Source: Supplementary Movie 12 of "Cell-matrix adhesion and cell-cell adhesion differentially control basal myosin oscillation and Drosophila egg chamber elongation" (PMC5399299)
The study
The authors image the basal side of follicle cells, the epithelium surrounding the Drosophila egg chamber, and ask how cell–matrix and cell–cell adhesions relate to non-muscle myosin II there. One method is LARIAT, an optogenetic tool in which blue light is meant to trap GFP-tagged proteins in clusters.

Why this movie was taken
It is the control for the Talin experiment, a wild-type follicle cell that does not express LARIAT (label "No LARIAT") but gets the same blue light. Talin-GFP marks a cell–matrix adhesion protein; MyoII-mCherry marks the myosin II regulatory light chain. Three panels: left, merge (Talin green, MyoII red); middle, Talin alone; right, MyoII alone, both in grey. Live confocal imaging of a dissected egg chamber, basal focal plane about 1 µm beneath the basal surface. The 488 nm laser serves both for GFP imaging and for illumination, every 30 s; the printed clock runs from 0' to 20'. Scale bar 5 µm.

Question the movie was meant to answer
Under repeated blue light without LARIAT, what happens over time to the level and arrangement of the Talin and myosin signals at the basal side of the cell?

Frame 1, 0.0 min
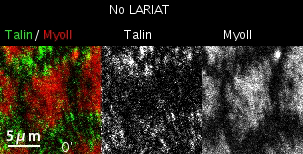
The basal surface of a follicle cell works as a small contractile sheet anchored to the basement membrane around the egg chamber. Parallel actin bundles carry myosin II, which pulls on them, while Talin couples their ends to integrins gripping the matrix. From other work, this basal myosin rises and falls over several minutes at mid-oogenesis, and the tension helps the egg chamber elongate.

At this first time point, the central cell already holds abundant myosin across its middle basal region, in a grainy, faintly streaked band running along the cell's long axis. Its neighbours hold myosin too, separated from it by myosin-poor zones along the lateral borders. Talin is complementary: it gathers in irregular patches toward the two ends of the myosin-rich region and is sparse beneath its centre, as expected if adhesions anchor the ends of contractile bundles, though actin is not labelled. The compact myosin spot near one corner of the cell is of unclear origin.

Without LARIAT, blue light has nothing with which to trap Talin-GFP, so this cell tests what illumination alone does. Myosin may still fluctuate naturally, and a gradual dimming could be photobleaching, so one frame cannot show whether this myosin level is a peak or a baseline.

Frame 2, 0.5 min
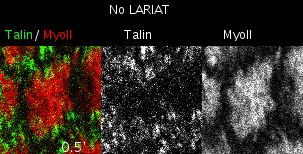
The central cell now carries more myosin on its basal side: within 30 s the signal rises by about a fifth and becomes fuller, reaching farther toward both ends and the lateral edges, where it meets the Talin patches. Myosin is probably being activated and assembling onto existing basal actin bundles, as in the rising phase of the natural oscillation, though one interval cannot establish a cycle.

Its two lateral neighbours go opposite ways. The one on the side of the compact spot loses myosin along the flank facing the central cell, so that the myosin-poor zone widens, while the one on the other side gains almost as strongly as the central cell. Opposite changes in adjoining cells argue against uniform bleaching or a change in excitation, but a slight shift or tilt of focus could contribute, particularly as the compact spot largely fades while a similar spot stands out beyond the opposite corner.

Talin keeps its end-of-cell patches, with only small changes in their outlines, and remains sparse beneath the centre. Adhesions therefore stay largely in place while myosin rises, with no sign of light-induced Talin clustering.

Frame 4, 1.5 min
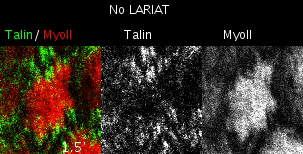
The central cell keeps building its basal myosin, now denser and more evenly filled, while its neighbours follow their own courses. One lateral neighbour loses most of its myosin, already fading at 1 min and only a dim haze by 1.5 min, the other lateral neighbour thins more slowly, and the cell touching the opposite side at one end gains a strong patch. Cells this close together rising and falling in opposite directions fit locally controlled assembly and disassembly of myosin, probably through ROCK and myosin phosphatase, and make bleaching or a general response to blue light an unlikely main cause.

Talin stays at the ends of the myosin-rich zone, but several patches now look like short streaks running roughly along the cell's long axis, and the myosin edge is notched around one of them. Rising tension may be aligning the adhesions with the bundles they anchor, although a slight focus change could also sharpen them. The cell borders are not labelled, so this movie cannot show directly whether the cell contracts; other work finds that basal contraction shortens follicle cells along the dorsal-ventral direction, in which the bundles run [PMC7961075]. The myosin-filled zone itself has hardly changed length so far.

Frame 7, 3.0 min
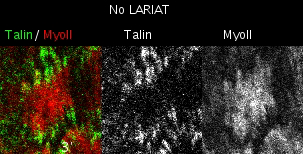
The central cell has passed its myosin peak and is now unloading its basal network. Myosin stays high until about 2–2.5 min, then falls to about three quarters of its peak by 3 min, and it does so unevenly: the arm reaching toward one end fades, while a core mid-cell and a lobe near the opposite end persist. The strongly loaded zone shortens along the bundle axis by about a fifth between 1.5 and 3 min, from roughly 9 to 7 µm, which could be contraction of the network or simply earlier loss at its ends. Patchy loss after a rise fits local myosin inactivation and filament disassembly. In other work on these cells, ROCK rises about 1 min before myosin and myosin phosphatase gathers at it about 1 min after, shutting it off, while Rho1 activity stays steady [PMC5865161]. However, the neighbour that had gained a strong patch and the one along the far lateral side dim too, so bleaching or a focus change may contribute.

Talin hardly falls with myosin. Its patches stay at the cell ends and become more distinct, with additional ones beside the end where the myosin arm is fading. Thin myosin prongs now overlap some of these patches, as expected where remaining bundles meet their anchors. Adhesions thus appear to outlast a drop in myosin over this minute, although a slightly more basal focus could also sharpen Talin.

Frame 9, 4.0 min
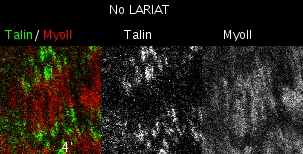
The central cell continues to unload basal myosin, and what remains now resolves into thin parallel streaks along the cell's long axis. The dense core and the end lobe present at 3 min fade steadily through 3.5 min, leaving dark gaps between the streaks. Myosin is probably leaving the basal network while a residual pool stays on the actin bundles, so their alignment shows once the dense signal has thinned.

A lateral neighbour does the reverse: between 3.5 and 4 min it assembles a compact myosin patch across from the central cell's flank, while the neighbour touching the central cell's end keeps dimming. A new patch forming within 30 s argues against bleaching or a field-wide focus change as the main cause of the myosin changes, and fits pulses timed separately in each cell.

Most Talin patches hold their places at the cell ends, but the Talin signal dims by roughly a seventh across the field. The adhesion layout is thus retained as myosin falls, while its Talin content may be dropping; partial release at lower tension, bleaching by the repeated blue light or a small focus change could each explain that dimming. No new Talin clusters form beneath the cell's centre.

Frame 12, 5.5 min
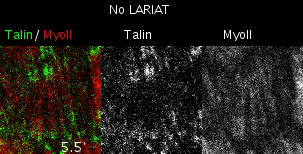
The central cell nears the trough of its myosin cycle, with only faint streaks and a small lobe near one end remaining by 5.5 min. The streaks lose contrast gradually over the interval, as expected if myosin keeps leaving the basal bundles faster than it assembles.

The lateral neighbour meanwhile remodels its new patch. Between 4 and 5 min the compact mass withdraws from the central cell's flank and becomes a stronger band along the neighbour's long axis, with Talin patches near both visible ends. Myosin is probably assembling along its bundles while turning over near the edge, though contraction or drift could also move it. Another neighbour, touching the lobe-bearing end, also gains myosin, so bleaching cannot explain the whole pattern.

Talin now differs between the central cell's ends: the main patches persist at one, while streaks near the lobe become weaker and more fragmented. Lower tension may be loosening those adhesions, but a focus tilt could look similar. Talin still does not cluster beneath the cell's centre.

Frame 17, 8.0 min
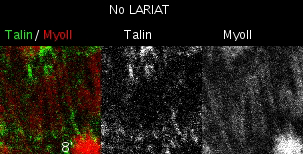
The central cell stays in its myosin trough, with faint streaks along its axis and its end lobe fading, while neighbouring cells run through their own pulses. The strongest begins beyond the lobe-bearing end, on the banded lateral neighbour's side: myosin builds there from about 6.5 min, is dense by 7 min and keeps rising to a maximum around 7.5–8 min. The cell beyond the opposite end peaks around 6.5–7 min, then dims. Such a steep rise under the same illumination shows that these cells can still recruit myosin, probably through local ROCK activation.

The lateral neighbour's band weakens as a broader, weaker patch appears nearer the central cell around 7–7.5 min, suggesting redistribution or fresh assembly within its basal network.

Talin remodels without spreading beneath the central cell. At the end away from the lobe, one irregular patch becomes a narrow axial streak while its brighter partner weakens. Overall the Talin signal has dropped by about a third since the start, at both ends, while its layout persists; bleaching or a slow focus change could account for much of this. Because central myosin remains low, rising tension in this cell is not an obvious cause of the new streak; the adjoining cell's pulse, adhesion turnover or focus could contribute.

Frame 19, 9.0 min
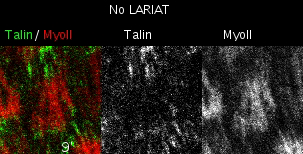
The central cell begins a second myosin pulse, showing that its earlier loss was reversible and not simply bleaching or light damage. Weak axial strands return at 8.5 min, then strengthen steeply by 9 min into broad bundles separated by dark gaps. Myosin is probably being reactivated and assembling on actin bundles that persisted through the trough. With the first peak near 2 min, peaks would be at least 7 min apart.

The lateral neighbour opposite the banded one rises almost in step, while the banded neighbour's patch fades and the strongly pulsing cell dims by 9 min. Adjacent cells can therefore coincide without the whole epithelium pulsing together.

Talin keeps its positions at the cell ends as myosin returns. The second patch away from the former lobe narrows into an axial streak, and one lateral myosin strand now runs into Talin streaks near the strongly pulsing cell, consistent with bundles reloading existing anchors. Talin still forms no clusters beneath the centre.

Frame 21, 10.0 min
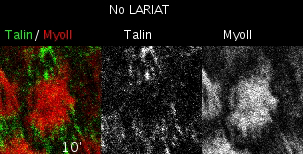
The central cell drives its second myosin pulse toward a peak, filling the gaps between its basal bundles. By 9.5 min the separate strands have merged into a nearly continuous mass, which brightens again by 10 min and ends in short prongs among the Talin patches. Myosin is probably assembling on bundles across the whole mid-basal region, too densely for single bundles to be resolved. With no decline yet, the two peaks are at least 8 min apart.

The lateral neighbour that rose in step now dims and splits into streaks, and the strongly pulsing cell drops to faint strands. Meanwhile, the cell beyond the former lobe end on the other side builds a dense patch, so the pulses again separate in time.

Talin responds differently at the two ends. Short axial streaks become clearer at the former lobe end, perhaps strengthened by renewed tension. At the opposite end one streak fades and its partner shortens to a spot at the myosin edge, so local turnover or a focus tilt remains possible.

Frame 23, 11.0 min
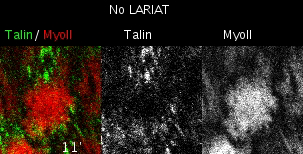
The central cell holds its second pulse on a broad plateau, with myosin still dense at 11 min and no clear decline. The network changes more in extent than in strength: it fills in along the flank facing the neighbour that earlier rose in step, and pushes farther among the Talin patches at the former lobe end, while the faint arm at the opposite end thins. Assembly probably now roughly balances disassembly, with myosin still being recruited at some margins, though slight drift could exaggerate the shift.

That in-step neighbour loses its streaks to a dim haze by 11 min, whereas the formerly banded neighbour regains axial strands and the cell with the dense patch stays loaded. The cells therefore remain on separate schedules.

Talin stays at the cell ends. Away from the former lobe, the spot at the myosin edge and a nearby streak persist; at the lobe end some streaks blur into broader patches where myosin now overlaps them, perhaps through adhesion remodelling or a small focus change. The centre remains free of clusters.

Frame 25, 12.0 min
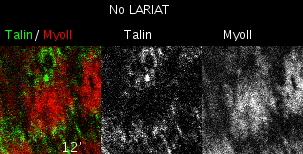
The central cell leaves its plateau and starts unloading its second myosin pulse. The loss is slight at 11.5 min, mainly at the end away from the former lobe, then steeper by 12 min, when the dense mass dims and dark gaps separate an axial strand along one flank. Myosin disassembly probably now outpaces recruitment. A peak around 10–11 min puts the two pulses roughly 8–9 min apart.

The formerly banded neighbour loads as the central cell unloads: its strands thicken into a dense network around a persistent myosin-poor slit, while Talin becomes more visible near both its ends. The cell with the dense patch dims too. The neighbour's rise argues against bleaching as the main cause, though a focus tilt could contribute.

The central cell's myosin-edge Talin spot stays bright as myosin falls, but a nearby streak disperses and patches farther out resolve into a ring of unclear origin. Patches at the former lobe end persist, and the centre stays free of clusters.

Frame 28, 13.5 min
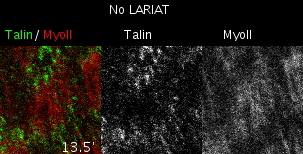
The central cell keeps unloading its second myosin pulse, repeating the pattern of the first. The dense mid-basal mass dims steadily from 12 to 13.5 min and opens into faint axial strands separated by dark gaps, with weak signal left toward the former lobe end. Myosin is probably dissociating from bundles that remain in place, as after the first peak.

The formerly banded neighbour follows with a short delay. It stays densely loaded at 12.5 min, then thins by 13 min and keeps mainly a patch near one end and axial strands by 13.5 min. With several cells now dim together, bleaching or defocus could contribute, although the neighbour's delay favours separately timed disassembly.

Talin also remodels: away from the former lobe, the bright myosin-edge spot weakens and elongates, and the ring breaks into separate patches. At the lobe end, patches near the central cell fade by 13.5 min while one farther to the side persists. Falling tension may loosen some anchors, but a focus change could look similar. The centre still gains no Talin clusters.

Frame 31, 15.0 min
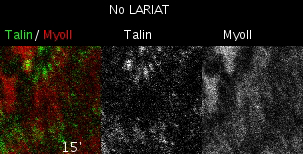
Two neighbours load fresh basal myosin while the central cell sinks into its second trough, keeping only a dim haze and faint axial strands. The cell beyond the end away from the former lobe loads first: myosin gathers there by 14 min and thickens into a dense wedge by 15 min. Its tapered tip runs into a Talin patch that becomes compact and bright as myosin arrives, as expected if contractile bundles converge on an anchor and load strengthens it. The neighbour that earlier rose in step with the central cell follows, building a sharp-edged patch from 14.5 min, now out of step with it. The formerly banded neighbour loses its remaining patch and strands.

These steep rises under unchanged illumination again favour separately timed myosin activation over bleaching or light damage. Talin nevertheless weakens at the former lobe end and along the banded neighbour's flank, where streaks dissolve into scattered spots. Adhesion loosening at low tension, bleaching or a focus tilt could each contribute. The central cell still shows no Talin clusters beneath its middle.

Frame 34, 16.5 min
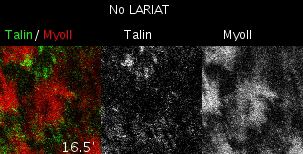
The central cell starts a third myosin pulse, so repeated illumination has not blocked its cycle. Basal myosin stays low at 15.5 min, gathers weakly by 16 min, then rises clearly by 16.5 min. The second pulse steepened near 9 min, putting these onsets roughly 7–8 min apart. Assembly is uneven: one dense strand and an oblique arm toward the formerly banded neighbour lead, leaving a dimmer gap within the network, probably because activation differs locally. A weak Talin focus appears on that flank before the arm reaches it, possibly a small anchor, though it is close to the noise.

The neighbour that rose in step earlier stays loaded, the wedge-bearing cell spreads its myosin sideways, and two cells beyond the former lobe end gain myosin. Several pulses now overlap, so a focus change could contribute. The wedge's Talin patch persists but frays by 16.5 min as its myosin tip blunts. Talin at the lobe end remains diffuse despite the new pulse, and the central cell still shows no large clusters.

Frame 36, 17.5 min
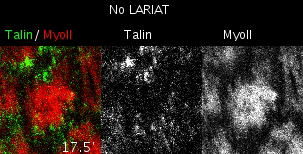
The central cell drives its third myosin pulse steeply upward, filling the dim gap in its network by 17 min and becoming a dense, nearly continuous mass by 17.5 min. The oblique arm thickens into a blunt lobe toward the formerly banded neighbour. The weak Talin focus on that flank was brightest at 16 min and is not clearly distinct from background specks now, so a small anchor there remains unproven. Myosin is probably now being recruited across the whole mid-basal network.

The neighbour that earlier rose in step unloads, as does the wedge-bearing cell, while the formerly banded neighbour regains faint axial strands and a cell beyond the former lobe end builds a patch. The pulses thus separate again.

Talin brightens at both ends by 17.5 min, with small spots emerging near the myosin edge at the former lobe end. The gain comes in a single 30 s step, about a quarter at one end and less at the other, and includes adhesions of the unloading wedge-bearing cell. Both the Talin and myosin signals become grainier at that moment, so refocusing or a change in imaging is the likelier cause than renewed tension, and the last part of the myosin rise may be slightly exaggerated too. The wedge's Talin patch stays bright, and looks brighter and larger in the same step, although that cell's myosin is falling; the adhesion thus persists past its load, but its brightening cannot be read as strengthening.

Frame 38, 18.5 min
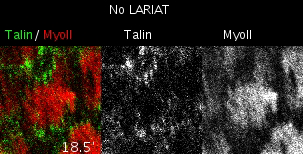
The central cell passes the peak of its third myosin pulse and begins unloading unevenly. Its basal mass is still dense at 18 min, then dims and becomes grainier by 18.5 min, while the lobe facing the formerly banded neighbour stays loaded and sends a short hook along that flank. Myosin disassembly probably now outpaces recruitment across most of the network, with activation persisting locally at the lobe. Peaks near 2, 10–11 and 17.5–18 min repeat at roughly 7–9 min intervals.

The formerly banded neighbour loads steeply around its myosin-poor slit, and the cell that produced the strong early pulse also gains myosin, whereas the once in-step neighbour falls to a haze and the wedge-bearing cell fades. These opposite changes argue against bleaching as the main cause.

Talin stays at the cell ends. Away from the former lobe, a patch resolves into short axial streaks and the ring-like arrangement reappears; at the lobe end, small patches persist. The middle remains free of clusters.

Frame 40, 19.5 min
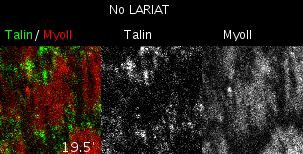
The central cell unloads its third myosin pulse across most of its basal network, including the lobe that had lagged. The main mass dims first, by 19 min, while the lobe and its hook stay loaded; by 19.5 min these too have faded to a faint strand, leaving broad, grainy axial bands. Local activation at the lobe has probably ended, so disassembly now dominates mid-cell, as after the two earlier pulses.

The formerly banded neighbour thins into separate axial strands, and the cell that produced the strong early pulse dims too. Defocus or bleaching could add to this shared decline, but a modest myosin patch builds at the end away from the former lobe. It lies where the central cell's own arm carried myosin during the first pulse and joins the central bands, so it may be a local reload of this cell's end; with borders unlabelled, an adjoining cell cannot be excluded. A compact myosin spot also appears on the opposite flank at 19.5 min, of unclear origin.

Talin stays at the ends as tension probably falls. Away from the former lobe, the ring partly breaks up while one axial streak at the myosin edge becomes compact and bright, suggesting local adhesion remodelling. The middle still lacks Talin clusters.

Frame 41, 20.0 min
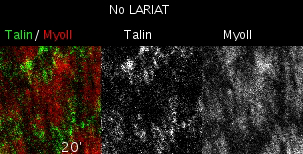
The central cell ends the movie still unloading its third myosin pulse mid-cell: the broad basal bands thin into patchy axial strands with wider dark gaps. The strongly pulsing cell and the formerly banded neighbour also dim, but the myosin patch at the end away from the former lobe strengthens further, so assembly continues locally. That patch may belong to the central cell's own arm or to an adjoining cell, since no border is labelled. The compact flank spot nearly fades within 30 s, so it was transient.

Talin remodels locally. The compact axial streak at the myosin edge loosens and dims while its neighbouring patch stays bright, and small foci become clearer at the former lobe end. Adhesion turnover or a slight focus tilt could explain this.

Over 20 min without LARIAT, the central cell completes two myosin rises and falls and most of a third, while Talin remains mainly at its ends without large clusters beneath the middle. The Talin signal nevertheless fell by about 40% by 16 min and ends about 30% below its start. Repeated blue light alone therefore neither clusters Talin visibly nor stops myosin pulsing, but the Talin loss may include bleaching, focus drift or a real decline, and subtler light effects cannot be excluded.

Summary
The basal side of each follicle cell works as a contractile sheet: myosin II pulls on actin bundles, which integrin adhesions containing Talin probably anchor to the basement membrane (actin, integrins and cell borders are not labelled here). The central cell loads and unloads this myosin repeatedly. Its signal peaks near 2 min, thins into axial streaks by 4 min and stays low until about 8 min. It rises again from 8.5 min, plateaus at 10–11 min and falls to a second trough by 15 min. A third pulse starts at 16–16.5 min, peaks near 17.5–18 min and is still unloading mid-cell at 20 min. Peaks are therefore roughly 7–9 min apart, and neighbours pulse on their own schedules. Pulsing of ROCK followed by local arrival of myosin phosphatase probably drives these changes; other work finds both cycling with basal myosin while Rho1 activity stays steady [PMC5865161]. Talin stays mainly at the cell ends, where individual patches sharpen, fade or shift over minutes, and remains sparse beneath the middle, but its overall signal declines.

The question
Without LARIAT, repeated blue light neither gathers Talin into new clusters beneath the cell's middle nor stops myosin pulsing. Myosin changes strongly in level and arrangement, from dense masses (11 min) to faint axial streaks (4, 15 and 20 min), but it recovers at 9 and 16.5 min, and its second and third peaks stay within about an eighth of the first. Talin keeps its end-of-cell layout from 0 to 20 min, but not its level: its signal falls by about a third by 8 min and 40% by 16 min, at both ends, with a small rise around 10–12 min. It then jumps partway back at 17.5 min in one 30 s step, ending about 30% below the start. Because both channels become grainier at that step, refocusing or an imaging change probably explains much of the recovery; bleaching, focus drift and real Talin loss could all contribute to the decline. The movie answers clearly for this cell that pulsing and overall Talin layout persist. It answers only partly whether light lowers Talin or has subtler effects, with one cell and no unilluminated comparison.

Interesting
Neighbouring cells often pulse out of step: at 12 min one loads as the central cell unloads. Each cell may have its own oscillator, or tension may pass between neighbours. I am confident of the asynchrony, which others also report, with coupling still unresolved [PMC7961075]. Tracking many cells and cross-correlating their myosin, then activating or ablating one cell, would test for coupling.

Talin may partly follow load. The patch at the wedge's tip brightens from 13.5 to 15.5 min as myosin arrives there while other Talin dims, then stays bright to 20 min although that cell's myosin falls, so adhesions may strengthen under load and release slowly. Slow ups and downs of total Talin also tend to match those of total myosin. My confidence is low to moderate, because focus could move both signals together and there are few cycles. Z-stacks with integrin labelling, and Talin FRAP at peak and trough, would help.

Myosin often fades unevenly, as at 18.5 min, when one lobe outlasts the main mass. Activation may be controlled locally within a cell. The pattern is fairly clear, the mechanism speculative. Imaging ROCK or myosin phosphatase alongside myosin, actin and a membrane marker would show whether local activity predicts these lobes and which cell owns each patch.

